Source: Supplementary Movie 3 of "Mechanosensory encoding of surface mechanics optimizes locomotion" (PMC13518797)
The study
The authors ask whether the gentle-touch receptor neurons in the body wall of the nematode Caenorhabditis elegans, and their mechanically gated ion channel MEC-4, have any role in crawling. They film worms on polyacrylamide gels of different stiffness.

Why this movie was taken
It is the representative mec-4 mutant on the softest gel (nominal stiffness 0.5 kPa); a separate movie shows a wild-type (N2) control on the same gel. One panel, one young adult worm, bright on a dark background, with no bacterial food on the gel. No fluorescent marker is described for this movie. The methods say such worms were filmed at 25 frames per second on a home-built tracking platform, so the background may shift as the worm is followed. The printed clock runs from 0.00 to 36.00 s; about half of the file's frames appear to be repeats. No scale bar is visible in the frames seen. The paper does not identify the other grey shapes in the field, or say which end of the worm is the head.

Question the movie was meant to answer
How does a worm with mutated mec-4 move and hold its body on a very soft surface?

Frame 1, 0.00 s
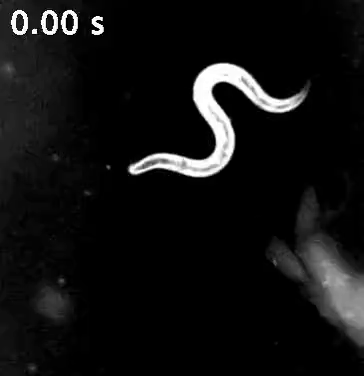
A crawling *C. elegans* is driven by body-wall muscle along its dorsal and ventral sides, pulling against a pressurised body and elastic cuticle. Cholinergic motor neurons excite muscle on one side while GABA neurons relax the opposite side, and stretch feedback within the motor circuit helps pass each bend along the body. The worm lies on its side, so these bends lie in the plane of the gel; they produce thrust because the surface resists sideways slip more than forward sliding.

Six touch receptor neurons run just beneath the cuticle, and their MEC-4 channels open when the skin is indented, classically triggering escape from gentle touch. This experiment asks whether they also inform crawling, here with mec-4 mutated and a gel so soft that it may yield under the body.

The mutant already holds a full undulatory posture: four bends alternate in side, with two deep ones at mid-body and shallower ones toward each end. Its muscles can therefore still produce strong, alternating curvature. The blunt end is probably the head, since a darker strip resembling the pharynx lies behind it and the opposite end tapers to a whip-like tail. One frame cannot show whether these bends are travelling, or whether their depth is abnormal without the N2 control.

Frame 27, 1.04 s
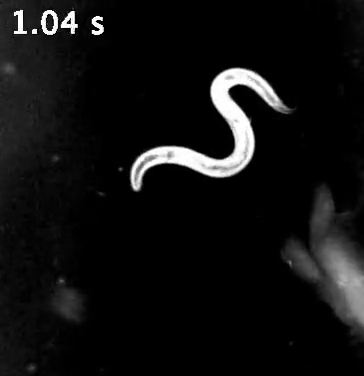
The mutant is crawling forward, so losing normal MEC-4 does not stop its motor circuit from driving a propagating wave. The blunt end leads, which strengthens its identification as the head. The body advances by roughly an eighth of its length: the dark spot behind the presumed pharynx moves ahead while the tail slides along the body's track, losing its last bend. The two deep mid-body bends stay nearly fixed relative to the background features, which shift as the worm is tracked. Body segments therefore pass through these bends, so curvature travels from head toward tail along the worm, with little overall sideways slip even on this soft gel.

The head first straightens and flicks slightly to one side by 0.64 s, then curls strongly the other way by 1.04 s. Head motor neurons probably switched excitation between opposing muscles, starting a deep new bend. The N2 worm filmed on the same gel swings its head tip about as widely, so the swing itself need not reflect the mutation.

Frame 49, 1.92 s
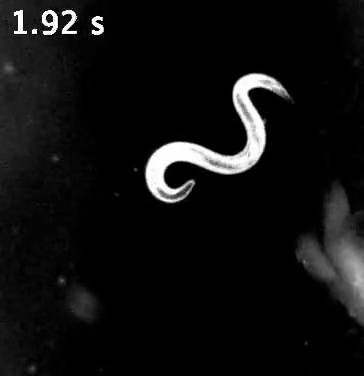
The mutant is turning sharply while still crawling forward: the bend begun at the head has deepened instead of giving way to an opposite head swing. From 1.04 to 1.92 s the head sweeps steadily through the same side, ending hooked back toward the body without touching it. The neck and the front of the trunk now enter this bend, whose outer edge stays nearly in place on the gel while the head moves around it. Muscle contraction on the inner side has therefore probably been sustained and passed backward. The older bends also hold their places closely as internal markings move forward through them and the tail follows, so traction persists.

The hook resembles an early omega turn, but no reversal is seen before it. It could equally be an exaggerated crawling bend. The neck turns through about 130 degrees, more than at any moment in the N2 worm on the same gel, so the soft gel alone does not readily explain it; altered touch feedback or one animal's individual turn both remain possible.

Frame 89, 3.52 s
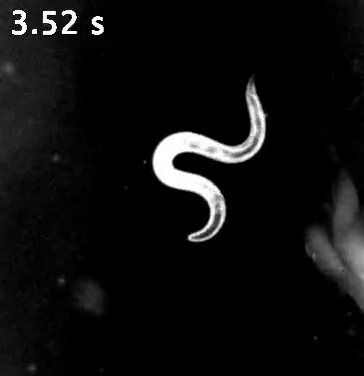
The mutant resolves its sharp turn by switching the head to the opposite side while crawling on, so the hook now reads as a deep undulatory bend rather than an omega turn. The head unhooks quickly, by 2.24 s, extends almost straight until about 2.72 s, then curls toward the other side by 3.52 s. Head motor neurons have probably moved excitation to the opposing muscles, showing that this alternation persists with mutated MEC-4.

The earlier hook persists as the deep mid-body bend, almost fixed relative to the drifting gel features while the trunk feeds through it. The tail slides along its old track and out of the rearmost bend, advancing by roughly a fifth of the body length. Forward progress therefore still exceeds slip, although the thin posterior seems to cut slightly inside its bend. In the N2 worm on the same gel, trunk bends are typically about half as curved, so the soft gel by itself does not impose this depth; with one worm of each genotype, lost touch feedback is a candidate cause, not a demonstrated one.

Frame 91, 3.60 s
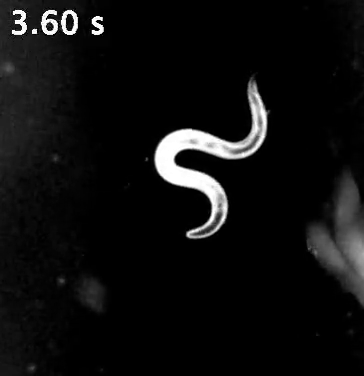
The mutant keeps crawling forward at an unbroken pace, with no pause or reversal as the new head bend forms. In 0.08 s its head and tail tips each advance by only about 1% of body length, close to the average rate since 1.92 s. The head is still curling toward the same side, so its motor neurons have probably not yet switched excitation back to the opposing muscles.

Most of the apparent body shift is camera tracking, because a speck beside the deep mid-body bend moves with it. Relative to that speck, the bend stays put while the dark marks in the trunk move toward it and the tail follows. The muscle wave is therefore still turning into forward motion without obvious sideways slip on this soft gel. The interval is too short to reveal any effect of mutated MEC-4.

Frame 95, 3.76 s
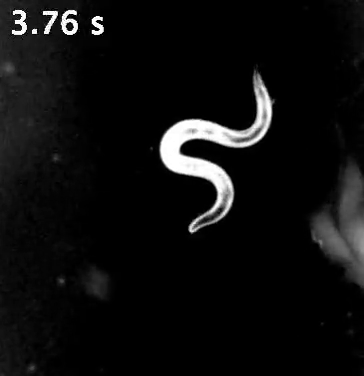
The mutant interrupts the head bend it has been building. The nose still lies along the curl at 3.68 s, but by 3.76 s it has turned outward, so the head tip curves opposite to the neck just behind it. Head motor neurons have probably released the muscles on the inner side, perhaps exciting the opposing set at the tip. In other studies, stretch-sensing head motor neurons (SMDD) help shape head bending (PMC6010301). That might explain how head swings continue with mutated MEC-4, though this movie cannot identify the cells involved. A tip movement this brief may be a quick exploratory flick or the start of a full change of side; 0.16 s is too short to tell.

The neck keeps the older curvature and stays almost fixed relative to the speck beside the mid-body bend. The dark trunk marks advance by about 2% of body length toward that bend, and the tail follows, so thrust continues without pause or obvious slip.

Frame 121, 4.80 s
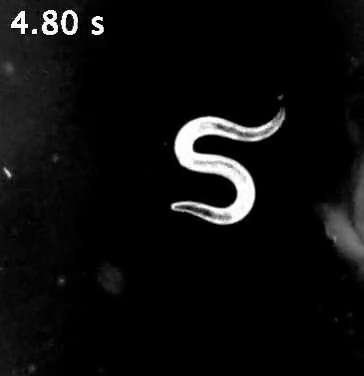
The mutant builds its front bend into a near U-turn while its head repeatedly leaves and rejoins the curl. The head straightens by 3.92 s, curls back to the same side through about 4.48 s, and by 4.80 s has opened again, almost straight with the nose turned outward. Head motor neurons probably relaxed the inner muscles briefly, re-excited them and relaxed them again, while the neck kept its side throughout. Such stuttering may be exploratory head casting superimposed on the slower body bend: in other work, casts run at about 1 Hz, faster than the crawling wave, and increase when that wave slows (PMC7014571). The N2 worm on the same gel also shows such re-curls, though fewer for each body bend.

Meanwhile the trunk marks travel into the mid-body bend, which stays fixed on the gel, and the tail advances by about 15% of body length, so thrust and pace persist. A speck beside the tail stays behind but shifts slightly inward, hinting at a little local slip or drag. The body is now a compact S with two deep opposing bends.

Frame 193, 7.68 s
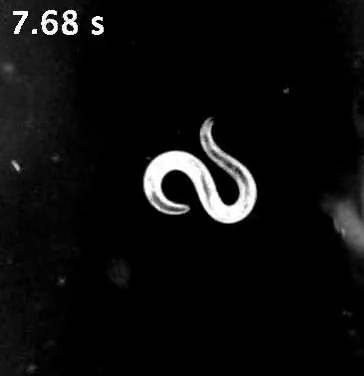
The mutant completes a change of side with its head and crawls forward into another deep bend. The head first curls back once more by 5.28 s, bringing the nose close to its own trunk. It crosses to the opposite side by 5.76 s, then curls, opens briefly at about 7.20 s and curls again into a nearly closed hook at 7.68 s. Head motor neurons have probably favoured the new inner muscles for about two seconds, with one short release. Repeated same-side curls followed by strong bending suggest rapid head casting on top of a slow bend rather than weak muscle. The neck changes side about every three seconds in this worm, roughly half as often as in the N2 worm on the same gel, and a slow body wave is known to leave more time for casts (PMC7014571).

The wave still passes tailward: the former front bend is now at mid-body, while the tail has advanced by roughly 30% of body length and is leaving the oldest bend. Relative to gel specks, the mid-body bend shifts by less than a body width, and the narrow posterior runs up to about half a body width off its old track. Propulsion therefore persists with modest slip.

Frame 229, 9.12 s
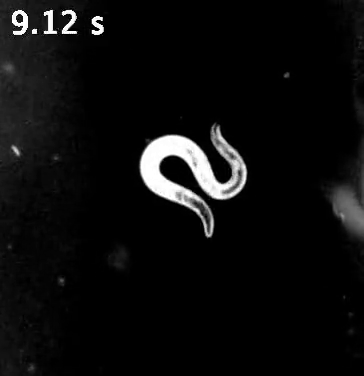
The mutant curls its head until the nose meets its own trunk, then steers free without reversing or stopping. The hook tightens and the nose reaches the trunk by 7.92 s. It swings outward by 8.16 s, returns to rest against the rear bend from about 8.32 to 8.88 s, and by 9.12 s bends clearly to the opposite side. Head motor neurons have probably switched muscle excitation after another re-curl, although the trunk may also have physically blocked the swing. Nose touch is sensed by neurons other than the gentle-touch receptors, yet in other work mec-4 mutants also respond less to nose touch (PMC4712962). The mutation could therefore contribute to the absence of backing, or self-contact may simply be too weak a stimulus; the movie cannot separate these.

The mid-body bend stays nearly fixed on the gel as the trunk feeds through it at almost its earlier pace, by about 15% of body length. The tail gains only about 10%, and the rear bend slips inward by under half a body width. Contact therefore does not visibly weaken the drive; the posterior lags mainly because its bend is tightening and slipping.

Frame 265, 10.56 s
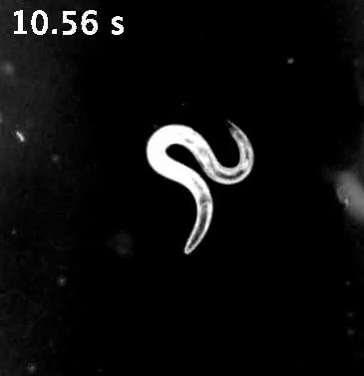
The mutant nearly stops while its freed head makes a broad new bend, opposite to the mid-body one. The head curls to the new side by 9.60 s, opens out until the nose points slightly the other way at 10.08 s, then curls back by 10.32 s and holds through 10.56 s. Head motor neurons probably released and re-excited the same muscles, another stutter. This time the nose is clear of the trunk, so contact cannot be the only cause of such stuttering.

The new bend has already spread into the neck, but behind it the bends almost cease to move along the body from about 9.6 s. The mid-body bend stays nearly fixed on the gel while its two limbs draw closer together, and the tail slips inward out of the oldest bend. The body advances by only about 5–8% of its length, and from 9.6 to 10.56 s at roughly a quarter of its earlier rate. The stall begins only after the nose has come free, so obstruction is not its cause. A fall in forward drive is the likelier explanation, perhaps helped by the tight folding.

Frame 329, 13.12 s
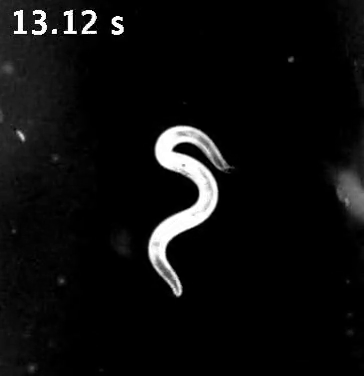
The mutant resumes crawling and changes head side in one continuous swing, so mutated MEC-4 does not prevent a regular alternation. The head curls further to the same side until about 11.36 s, opens out by 11.84 s, and is bent the opposite way by 12.32 s. It eases a little at about 12.5 s, curls again by 12.8 s and opens by 13.12 s. Head motor neurons have probably exchanged excitation between opposing muscles in a single switch, then varied their drive to the new inner muscles. The quick re-curls therefore persist, but they need not delay the change of side.

The completed head curl becomes the deep bend of the front trunk and stays nearly fixed on the gel while the pharyngeal region passes through it. The body advances by roughly a quarter of its length and the tail by slightly less, much faster than in the last interval even though the rear fold remains narrow. Tight folding alone therefore does not explain that slowing. Grip is weaker behind: the oldest bend flattens as the thin tail cuts inside its track, and the former mid-body bend slips inward by nearly half a body width, perhaps because the narrow tail provides little lateral resistance.

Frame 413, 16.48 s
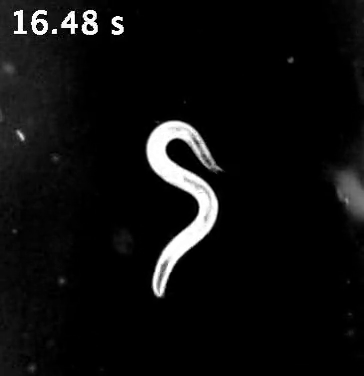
The mutant makes its first clear reversal of the movie, so mutated MEC-4 does not disable the motor program for backing. It first crawls on: the head curls strongly, briefly hooks its nose inward at 14.24 s, then straightens by 14.80 s as the tail slips forward by roughly a tenth of body length. Progress stalls at about 14.7 s and the trunk creeps back slightly until 15.36 s. By 15.92 s the head is withdrawing and the tail pushing back. By 16.48 s the trunk has backed by nearly a fifth of a body length, more than it had gained, and the tail has given up most of its advance.

The trunk feeds backward through bends that stay nearly fixed on the gel, while the head bend unwinds as the nose draws out of it. Curvature therefore now travels toward the head. Drive has probably shifted from B-type to A-type motor neurons, under command interneurons such as AVA. No touch or obstacle is visible, so the trigger is unknown: spontaneous reversals are normal off food, and in other work mec-4 mutants make them more often there (PMC4712962). The tail bend widens outward by half a body width or more, perhaps as the thicker trunk backs into it.

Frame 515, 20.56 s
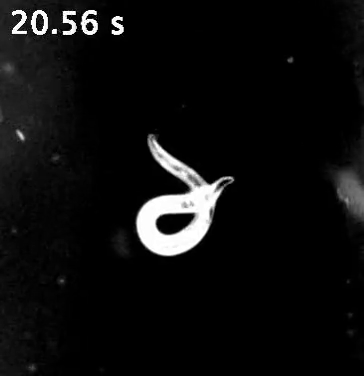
The mutant follows its short reversal with an omega-like turn, redirecting itself by a body fold, so mutated MEC-4 leaves this reorientation sequence intact. The tail pushes back only slightly more by 17.12 s, then runs forward. Meanwhile the head swings to the side already shortened at mid-body, so the two bends merge into one large loop instead of alternating. Head and neck motor neurons, probably including SMD and RIV, have likely sustained excitation on that side.

The nose reaches the trunk by 19.20 s, slides along it, and by 20.56 s the head has crossed the trunk and emerged beyond it, pointing roughly back against the earlier direction of travel. A crossing this deep resembles the delta turns described in other work, but the movie does not show which side is ventral. Contact prompts no backing.

The loop's outer edge stays nearly fixed on the gel while the tail advances about a third of a body length, so grip supports even this fold.

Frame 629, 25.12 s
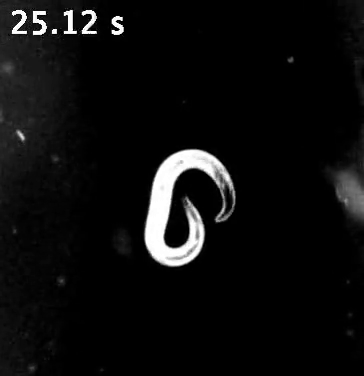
The mutant crawls out of its self-crossing turn but keeps steering toward the same side, so the reorientation continues instead of giving way to alternating undulation. The head extends past the crossing and points slightly the other way at 21.28 s. It then curls back toward the loop's side by about 22.2 s and repeats the curl, with openings near 22.4, 23.20 and 24.80 s, before curling again at 25.12 s. The early outward swing leaves only a faint opposite bend in the trunk, which is nearly straight by the end. Head motor neurons probably re-excited the same inner muscles each time, a series of head casts carried on a persistent turning bias.

The tail slides forward across the trunk and clears it inside the loop between 24.32 and 25.12 s, advancing by roughly a quarter of a body length, slower than in the opening seconds. The loop's far end shifts by under half a body width, but the trunk limb at the crossing swings sideways by more than a full width. Grip therefore held less well while unfolding than while folding. Prolonged self-contact again triggers no backing; reduced touch sensitivity could contribute, but the movie cannot show this.

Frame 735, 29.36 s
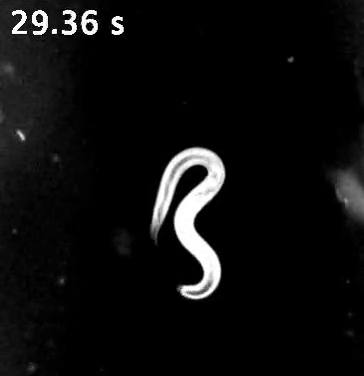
The mutant ends its long one-sided turn and returns to alternating undulation, so the steering bias was temporary and its motor circuit recovers a normal pattern with mutated MEC-4. The head curls to meet the tail tip at about 25.76 s, opens along the tail until about 26.1 s, then curls the same way again until the nose reaches the trunk by 26.64 s. By 27.20 s it has bent to the opposite side, with the nose against the tail. It clears the tail by 28.00 s, begins swinging back by 28.64 s and is hooked by 29.36 s. Head motor neurons have probably exchanged excitation twice. Nose contact could have helped trigger the first switch: in other work, touch-sensitive OLQ neurons help modulate head foraging movements (PMC3145979).

The opposite bend becomes the front-trunk bend, as expected of a tailward wave. The body and tail advance by roughly two-fifths of a body length, faster than in the last interval. The apex of the large bend stays nearly fixed on the gel, while its front limb draws inward by half a body width or more. The rear limb follows its old track within about a quarter of a body width, so here the posterior grips well.

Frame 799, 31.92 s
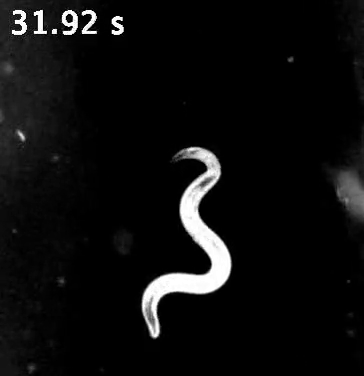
The mutant crawls forward in regular alternating undulation at close to its opening pace, so losing normal MEC-4 function does not prevent a sustained, efficient run on this soft gel. The head hook opens by 29.76 s, re-forms on the same side by about 30.1 s, then gives way to an opposite bend that is clear by 31.04 s and deepens through 31.92 s. Head motor neurons have probably relaxed and re-excited one muscle set before switching. This brief stutter occurs with the nose free and does not slow the trunk, so uneven head timing need not disturb the body wave.

The tail advances by nearly 30% of body length, this time staying largely within its old track through the rear bend. Grip is therefore not always poor posteriorly. The older bends move by roughly half a body width or less, while the front bend widens outward as the thicker trunk enters it, perhaps through yielding gel or continued muscle contraction. The N2 worm on the same gel has shallower bends and slips sideways several times faster, so deep folding here goes with good grip; one worm of each genotype cannot show that mec-4 is the cause.

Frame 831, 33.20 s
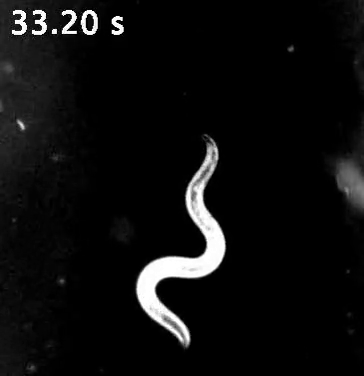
The mutant layers quick head swings on a slower crawling wave, so mutated MEC-4 leaves both rhythms working. The head curls into the front bend by 32.32 s, opens by 32.56 s, curls to the same side again by 32.96 s and reopens by 33.20 s, with only its tip turned slightly the other way. That cycle takes about 0.65 s, while the front bend keeps its side throughout. The repetition suggests that the earlier "stutters" may be head casts rather than failed switches. In other work, such casts are nested within body undulation and involve head motor neurons such as SMD, though this movie cannot identify the cells.

The pharyngeal region passes through the front bend, which deepens, while the tail slides out of the oldest one, so curvature still travels tailward. Head and tail each advance by roughly 11% of body length, slightly slower than before. The main bends shift by only about a third of a body width relative to gel specks, so grip largely holds.

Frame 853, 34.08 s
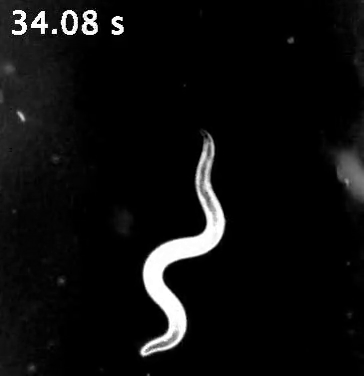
The mutant turns its latest head cast into a full switch of side, forming a new front bend, so its alternation persists with mutated MEC-4. The slight outward turn of the nose at 33.20 s grows steadily into a clear opposite curl by 33.76 s. It is sharpest at about 33.92 s, with only the tip easing by 34.08 s. Head motor neurons have probably moved excitation to the opposing muscles and held it there long enough for the bend to enter the neck.

The head gains more than a tenth of a body length, partly by swinging sideways, but the tail tip advances only about 1–2%. Internal marks still move headward through the bends, so the wave is running. Yet the trunk limb between the two main bends shifts tailward by about half a body width relative to gel specks, and the rear bends flatten. Slip therefore seems to consume much of this stroke, perhaps because the gel yields or the trunk is unfolding. The N2 worm on the same gel slips sideways faster than this, so slip alone is no sign of weak propulsion caused by mec-4.

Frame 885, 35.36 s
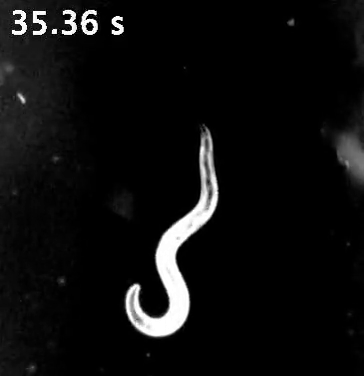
The mutant carries its switch of side into a deep new front bend, supporting the view that head casts are nested within a slower body wave rather than being failed switches. The nose eases outward until 34.24 s, curls into the new bend by 34.56 to 34.88 s, opens by 35.20 s and curls again by 35.36 s. Head motor neurons probably vary their drive to the inner muscles quickly while the neck keeps its side.

The front bend barely moves on the gel while roughly another 14% of body length passes through it. The tail tip gains only about 4%, mostly before 34.56 s. Behind the front bend, both older bends flatten and shift inward, by about a third to two-thirds of a body width. Unfolding therefore explains much of the tail's lag, favouring that reading of the last interval over weak propulsion. Rear muscles may be bending less, or the gel may yield. The rear bends become shallower, nearer to the N2 worm's on the same gel, so this posture is not one the mutant holds all the time.

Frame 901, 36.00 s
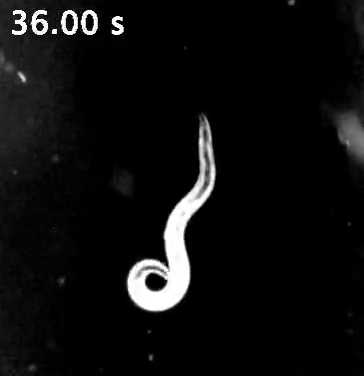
The mutant ends the movie by closing its new front bend into a tight loop, curling its head until the nose meets its own trunk. Unlike the recent head casts, the curl deepens steadily, without reopening, to first contact at about 35.84 s. By 36.00 s the nose bends inward along the trunk, probably because sustained inner-muscle contraction presses it there. No withdrawal follows, but 0.16 s is too short to judge any response or call this an omega turn.

The front bend slips tailward by only about a quarter of a body width on the gel as roughly a tenth of body length passes through it. The trunk marks and tail gain just 3–4%, while the mid-body bend flattens inward by nearly half a body width, so unfolding again supplies much of the head's advance.

Across the movie, mutated MEC-4 spares propulsion, alternation, reversal and deep turning. Its folding exceeds that of the N2 worm filmed on the same gel, whose trunk is typically about half as curved and never touches itself. Whether that difference belongs to the genotype rather than to these two animals needs more worms.

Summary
*C. elegans* crawls when head motor neurons start bends, the ventral-cord circuit passes them tailward through opposing body-wall muscles, and the gel resists sideways slip. The mec-4 mutant keeps all these elements. It moved forward with the blunt, presumed head leading, at about 0.13 body lengths per second, feeding its trunk through bends nearly fixed on the gel (0.00–3.76 s). Its head repeatedly curled, opened and re-curled before switching sides (3.76–5.76 s), then hooked until the nose met the trunk (7.92 s). The trunk kept its pace through that contact, nearly stopped at 9.6–10.5 s with the nose free, then resumed. It reversed by about a fifth of a body length (about 15.4–17.0 s), folded across itself (19.20–20.56 s) and uncrossed by 25.12 s, curling repeatedly to one side. Alternation returned by 29.36 s and a brisk run followed to 31.92 s. Rear bends later flattened, so the tail lagged, and the front closed into a loop with nose contact (35.84–36.00 s). Slip was modest throughout.

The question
The movie shows clearly that this mutant crawls by a tailward-travelling wave and can also reverse and turn. It holds its body in strongly curved, compact shapes: a folded S at 3.76 s, a narrow rear hook at 13.12 s, a long folded loop at 29.36 s and a closed front loop at 36.00 s. It can also hold a more open undulation, as at 0.00 s. The N2 worm filmed on the same gel differs. Its trunk is about half as curved and its outline spans about 0.77 of body length, against 0.49 in the mutant. It alternates sides about twice as often, neither reverses nor touches itself, and slips sideways several times faster, without moving forward faster along its body. Deep, slow folding with good grip is therefore not simply what this gel imposes. One worm of each genotype cannot show that mec-4 is the cause; that needs more animals, on soft and stiff gels.

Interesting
1. The head curls and reopens within one body bend (about 0.65 s at 32.32–32.96 s). These are probably head casts nested in the slower wave; I am fairly sure. N2 re-curls too, but less often per bend. Because slow waves are known to permit more casts (PMC7014571), the excess may follow from slow alternation rather than from lost touch itself. Comparing casts in N2 and mec-4 bends of matched duration, with SMD imaging, would test this.

2. The nose touched the body repeatedly (7.92, 19.20, about 25.8, 26.64 and 35.84 s) without visible backing, though the last contact ends with the movie. The worm may discount self-contact, the touch may be too gentle, or the mutation may dull the response, since mec-4 mutants respond less to nose touch (PMC4712962). The observation is firm, its cause uncertain. N2 never touched itself, so matched self-contact and external nose touch in both genotypes are needed.

3. Against unchanged gel features, the head at 29.36 s lies within about 2% of a body length of its position at 13.12 s, so reversal and looping cancelled 16 s of crawling. This could be local search after food removal, which would fit the raised off-food reversal rate reported for mec-4 mutants (PMC4712962), or a turning bias. The return is clear, its meaning speculative. Longer tracks with known time off food, in both genotypes, would separate these.

